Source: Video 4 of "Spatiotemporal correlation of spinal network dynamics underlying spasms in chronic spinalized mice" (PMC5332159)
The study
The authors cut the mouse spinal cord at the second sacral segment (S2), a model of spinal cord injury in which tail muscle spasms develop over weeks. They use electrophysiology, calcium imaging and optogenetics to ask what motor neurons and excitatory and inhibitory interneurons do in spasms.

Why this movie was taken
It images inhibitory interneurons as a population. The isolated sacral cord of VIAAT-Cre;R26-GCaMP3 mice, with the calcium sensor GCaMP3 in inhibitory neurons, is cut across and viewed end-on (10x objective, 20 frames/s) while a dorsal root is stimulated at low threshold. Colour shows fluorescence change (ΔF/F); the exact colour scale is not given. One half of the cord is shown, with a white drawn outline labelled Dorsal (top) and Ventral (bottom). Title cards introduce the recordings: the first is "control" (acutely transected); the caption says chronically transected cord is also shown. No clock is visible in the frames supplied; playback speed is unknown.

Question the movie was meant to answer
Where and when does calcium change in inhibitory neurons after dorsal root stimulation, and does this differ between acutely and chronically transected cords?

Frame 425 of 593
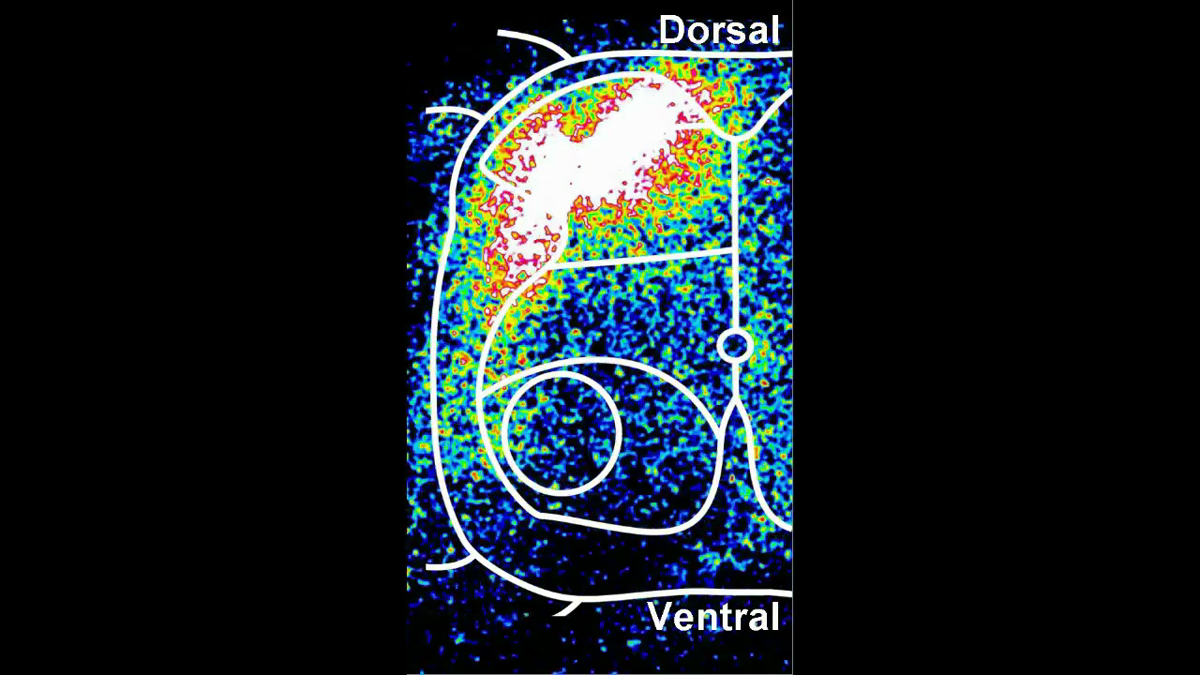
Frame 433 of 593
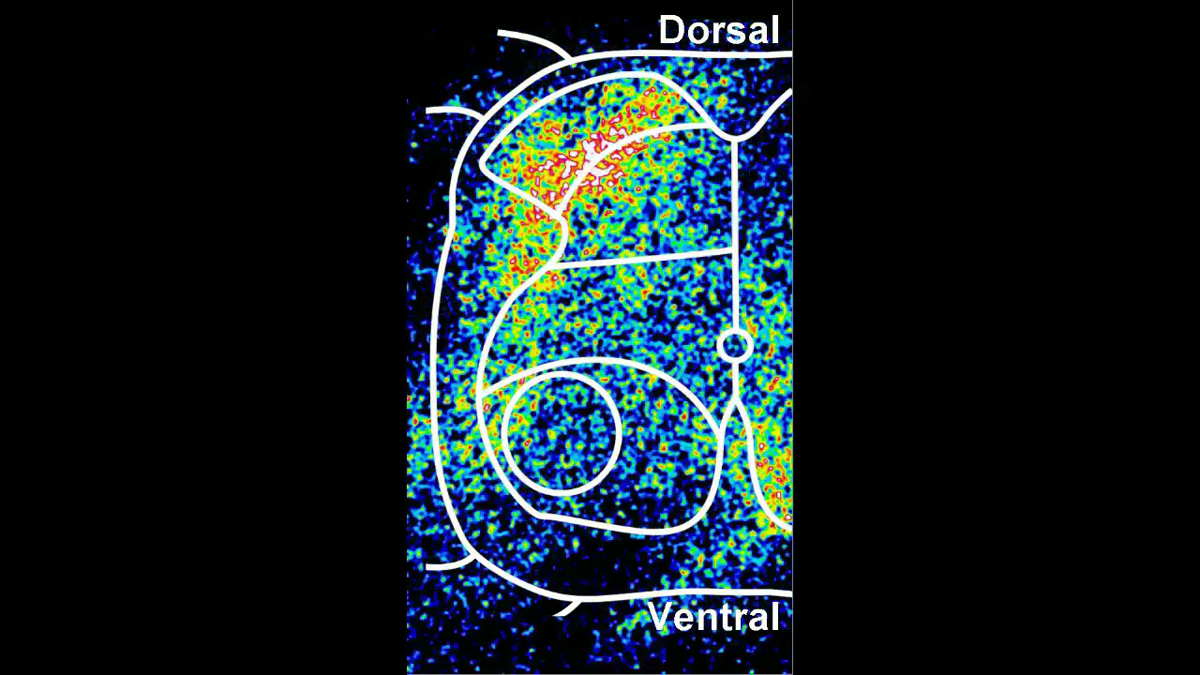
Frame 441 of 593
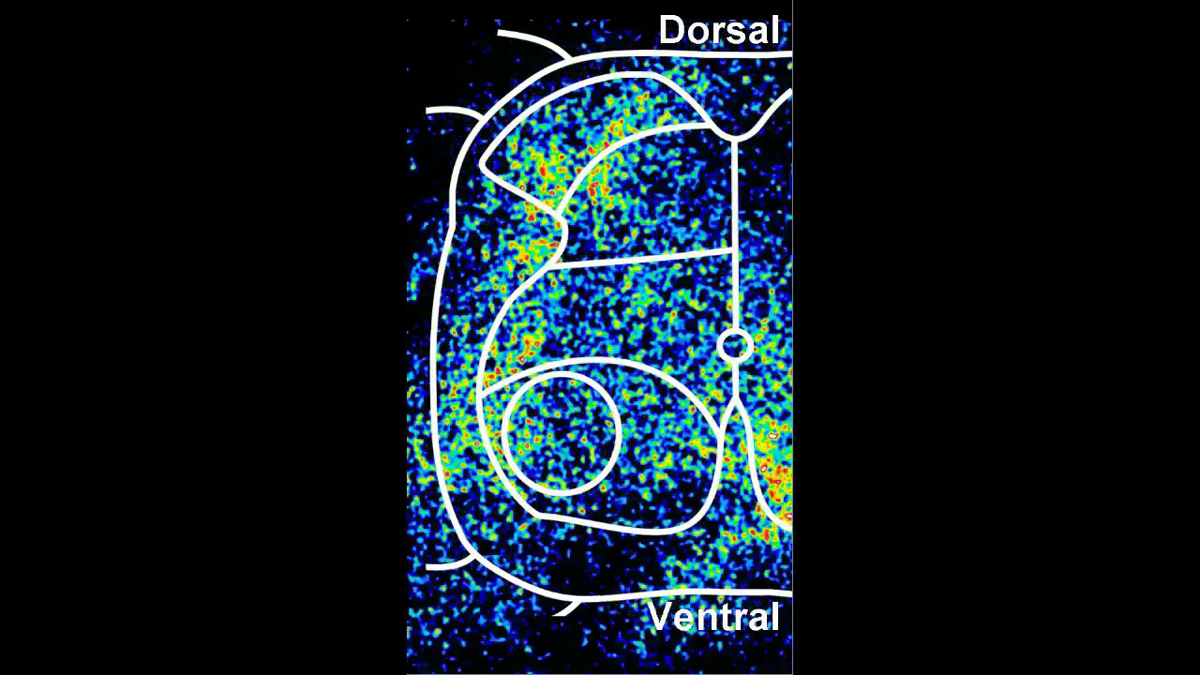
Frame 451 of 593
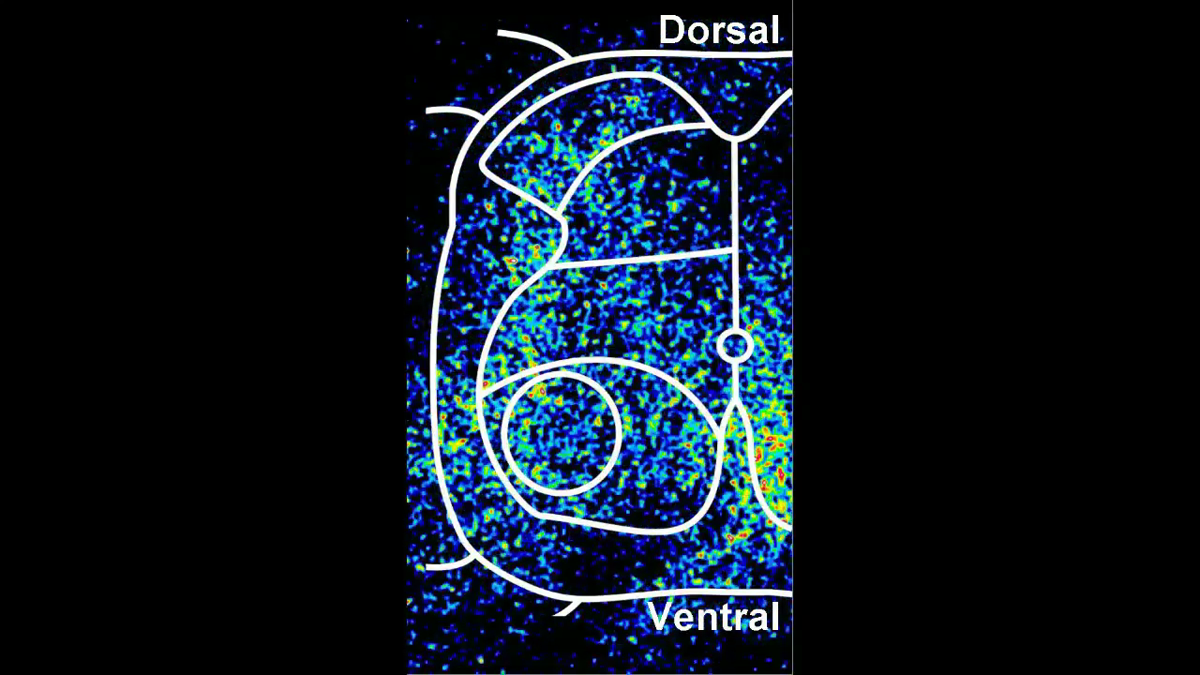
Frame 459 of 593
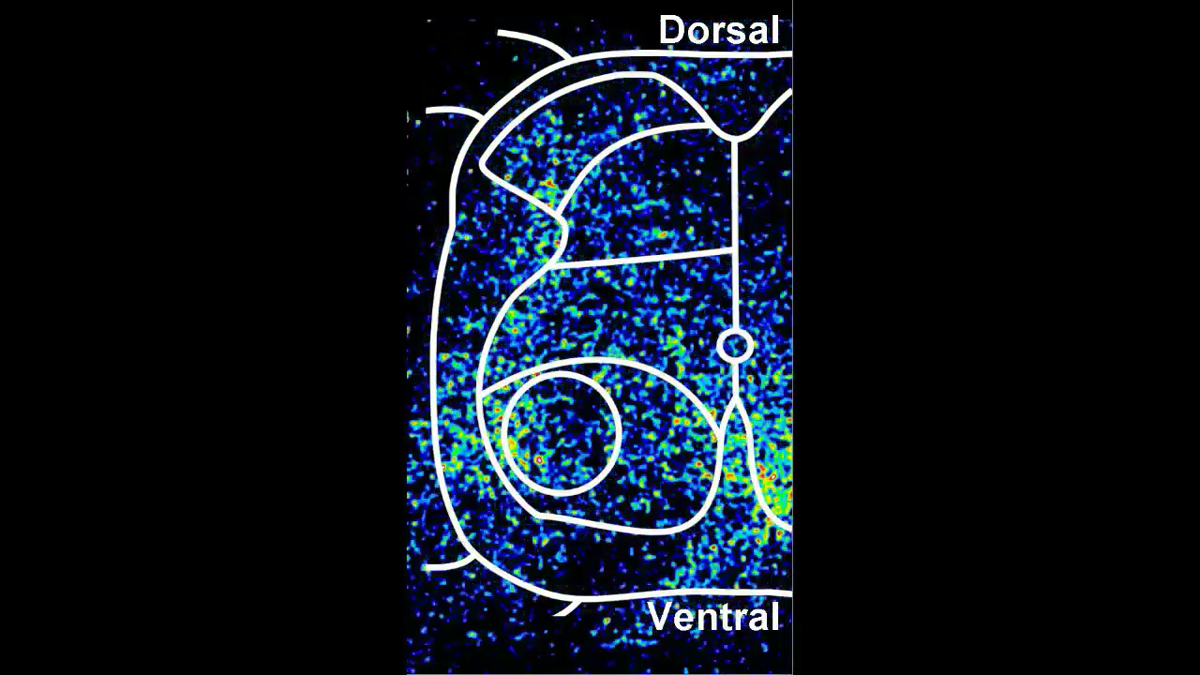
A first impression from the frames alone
A late inhibitory focus in the opposite medial ventral horn peaks after the dorsal burst and outlasts it. Seen: this site is weak while the dorsal band is saturated (421-425), builds at 433, is the strongest focus by 441 and stays so through 477 as the dorsal horn fades. The control shows no equivalent. Established: commissural neurons cross near the central canal and can reach inhibitory cells on the other side. Inference: a delayed crossed relay recruits inhibitory interneurons there. A growing signal beneath a fading dorsal source argues against simple scatter. Movement is not excluded, because nearby ventral white matter and the area beyond the ventral surface also rise.

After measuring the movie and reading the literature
Ventral midline glow after nerve stimulation, origin unclear
In one recording of a chronically injured cord, a bright patch by the ventral midline outlasts the dorsal response in inhibitory cells, but it rises together with the rest of the ventral cord and its place in the tissue is uncertain, so a delayed crossed relay is not shown.

What cannot be tested comes first. There is one chronic inhibitory recording with one stimulus, half a cord in view, no static colour reference and no lesion or drug. The single prediction of a delayed crossed relay that the movie can test, an onset separate from the rest of the ventral cord, came out against it.

What is seen: after dorsal root stimulation of this chronically transected cord, inhibitory neurons light up in the dorsal horn and then, more weakly, through the ventral cord. A patch near the ventral midline, cut by the field edge, climbs from about 0.04 to 0.6 of the display range, peaks at frames 438-440 and exceeds the dorsal horn from 434 to at least 476. From 436 it is brighter than all 488 equal-sized windows on the stimulated side, and it beats its mirror strip in 27 of 27 sampled frames wherever the midline is placed within reason. It is a real local maximum. The one acute inhibitory recording shows nothing there, although its display floor is clipped.

What goes against the first reading: scaled to its own peak, the patch rises with the ipsilateral ventral horn (0.80 against 0.82 at 428, 0.99 against 0.99 at 440), and lateral white matter has a similar half-rise. It holds on a little longer late, but unevenly, and a simulation shows the display floor makes dimmer tissue seem to fade sooner. A crossed relay need not lag the same-side horn, so this removes support rather than refuting it. Dorsal scatter is excluded as the main cause, because the patch grows while the dorsal signal falls.

Its anatomy is uncertain. In the movie it lies mostly beyond the drawn contralateral border; in Figure 4G, very probably the same recording, it straddles the end of that line and reaches the ventral surface. Widefield imaging of a thick cord, a similar time course outside the cord and a late blob below the ventral midline in the control keep an optical contribution open.

The authors report sustained dorsal-to-ventral inhibitory activity, plot its slow ventral trace and print this patch, but measure only the stimulated side and never mention it. They show that chronic cords drive contralateral ventral roots, so crossed recruitment is plausible. Video 3 lacks the patch, while the same measure finds that movie's late motor-column wave.

Verdict: a genuine local feature of one already published response. That it marks opposite-side inhibitory neurons is possible, about 15%, and untested.

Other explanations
1. Delayed crossed recruitment of contralateral inhibitory cells (about 15%). For: dorsal root stimulation drives contralateral ventral roots in chronic but not acute cords, N=10; focus exceeds the mirror strip in 27 of 27 frames. Against: no distinct delay from the ipsilateral ventral horn; uncertain side; no lesion, block or bilateral view.
2. Out-of-focus or optical artefact: glow from cord beneath the cut face, the ventral fissure, or low baseline F (about 20%). For: widefield epifluorescence of a thick cut cord; dF/F inflates dim tissue (inference); white matter and pixels beyond the cord follow a similar curve; the acute control also has a late blob below the ventral surface near the midline, after the dorsal response, frames 143-157. Against: that blob is elsewhere, outside the outline; the chronic focus is strongest inside it.
3. Gross movement (about 5%). For: no motion reference described; negative dF/F is clipped, so a paired decrease could not be seen. Against: isolated, pinned cord without muscle; a broadly similar rise and fall in all ventral regions.
4. Scatter from the dorsal burst (very low). Against: focus rises while dorsal falls; opposite dorsal horn fades with dorsal, 0.36 at 426 to 0.10 at 440.

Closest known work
Nearest, opened: PMC5332159, the source. Same: sustained ventral inhibitory activation and contralateral motor output after chronic transection, and the focus itself is printed in Fig. 4G. Left as new: only its measurement and the question of side; no mechanism.
Opened in part: PMC5961933, the protocol for this preparation; passages found give set-up only, no crossed inhibitory activity. PMC10717121, Renshaw-like cells mostly medial to Onuf's nucleus in cat sacral cord; shows inhibitory cells medial to sacral motor neurons, not delayed or crossed; its references cite Jankowska 1978, crossed disynaptic inhibition of sacral motoneurons (title only).
Not opened: PMC6992651 (interneuron afterdischarges after afferent trains in cat), PMC7830402 (crossed reflexes in human spinal injury), PMC6879559 (V3 commissural neurons in locomotion).
My eight searches found no imaging of contralateral inhibitory cells in spasms.

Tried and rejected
- Late, separate onset: rejected; the rise overlays the ipsilateral ventral horn.
- Clearly slower decay than the ventral horn: not secure, partly a display-floor effect.
- The patch as a product of a slightly misplaced midline: not supported, since it beats the mirror strip in 27 of 27 frames at four midline positions, though this does not settle its side.
- Dorsal scatter: rejected as main cause.
- Frame-to-frame fine texture as a test of fixed cells or movement: uninformative, -0.05 to 0.16 everywhere.
- Video 3: the same region stays at 0.08 or less in both recordings, while the measure does find the chronic cord's late lamina IX wave (0.01 at 561, 0.22 at 571), so it can detect late ventral signals.
- Timing from the Stim. label: rejected, it lasts 19 frames in control and 8 in chronic.
- Matching to Fig. 4G gives roughly 0.15-0.2 s per file frame (inference), which would put the focus peak before the spasm; too loose to rest on.

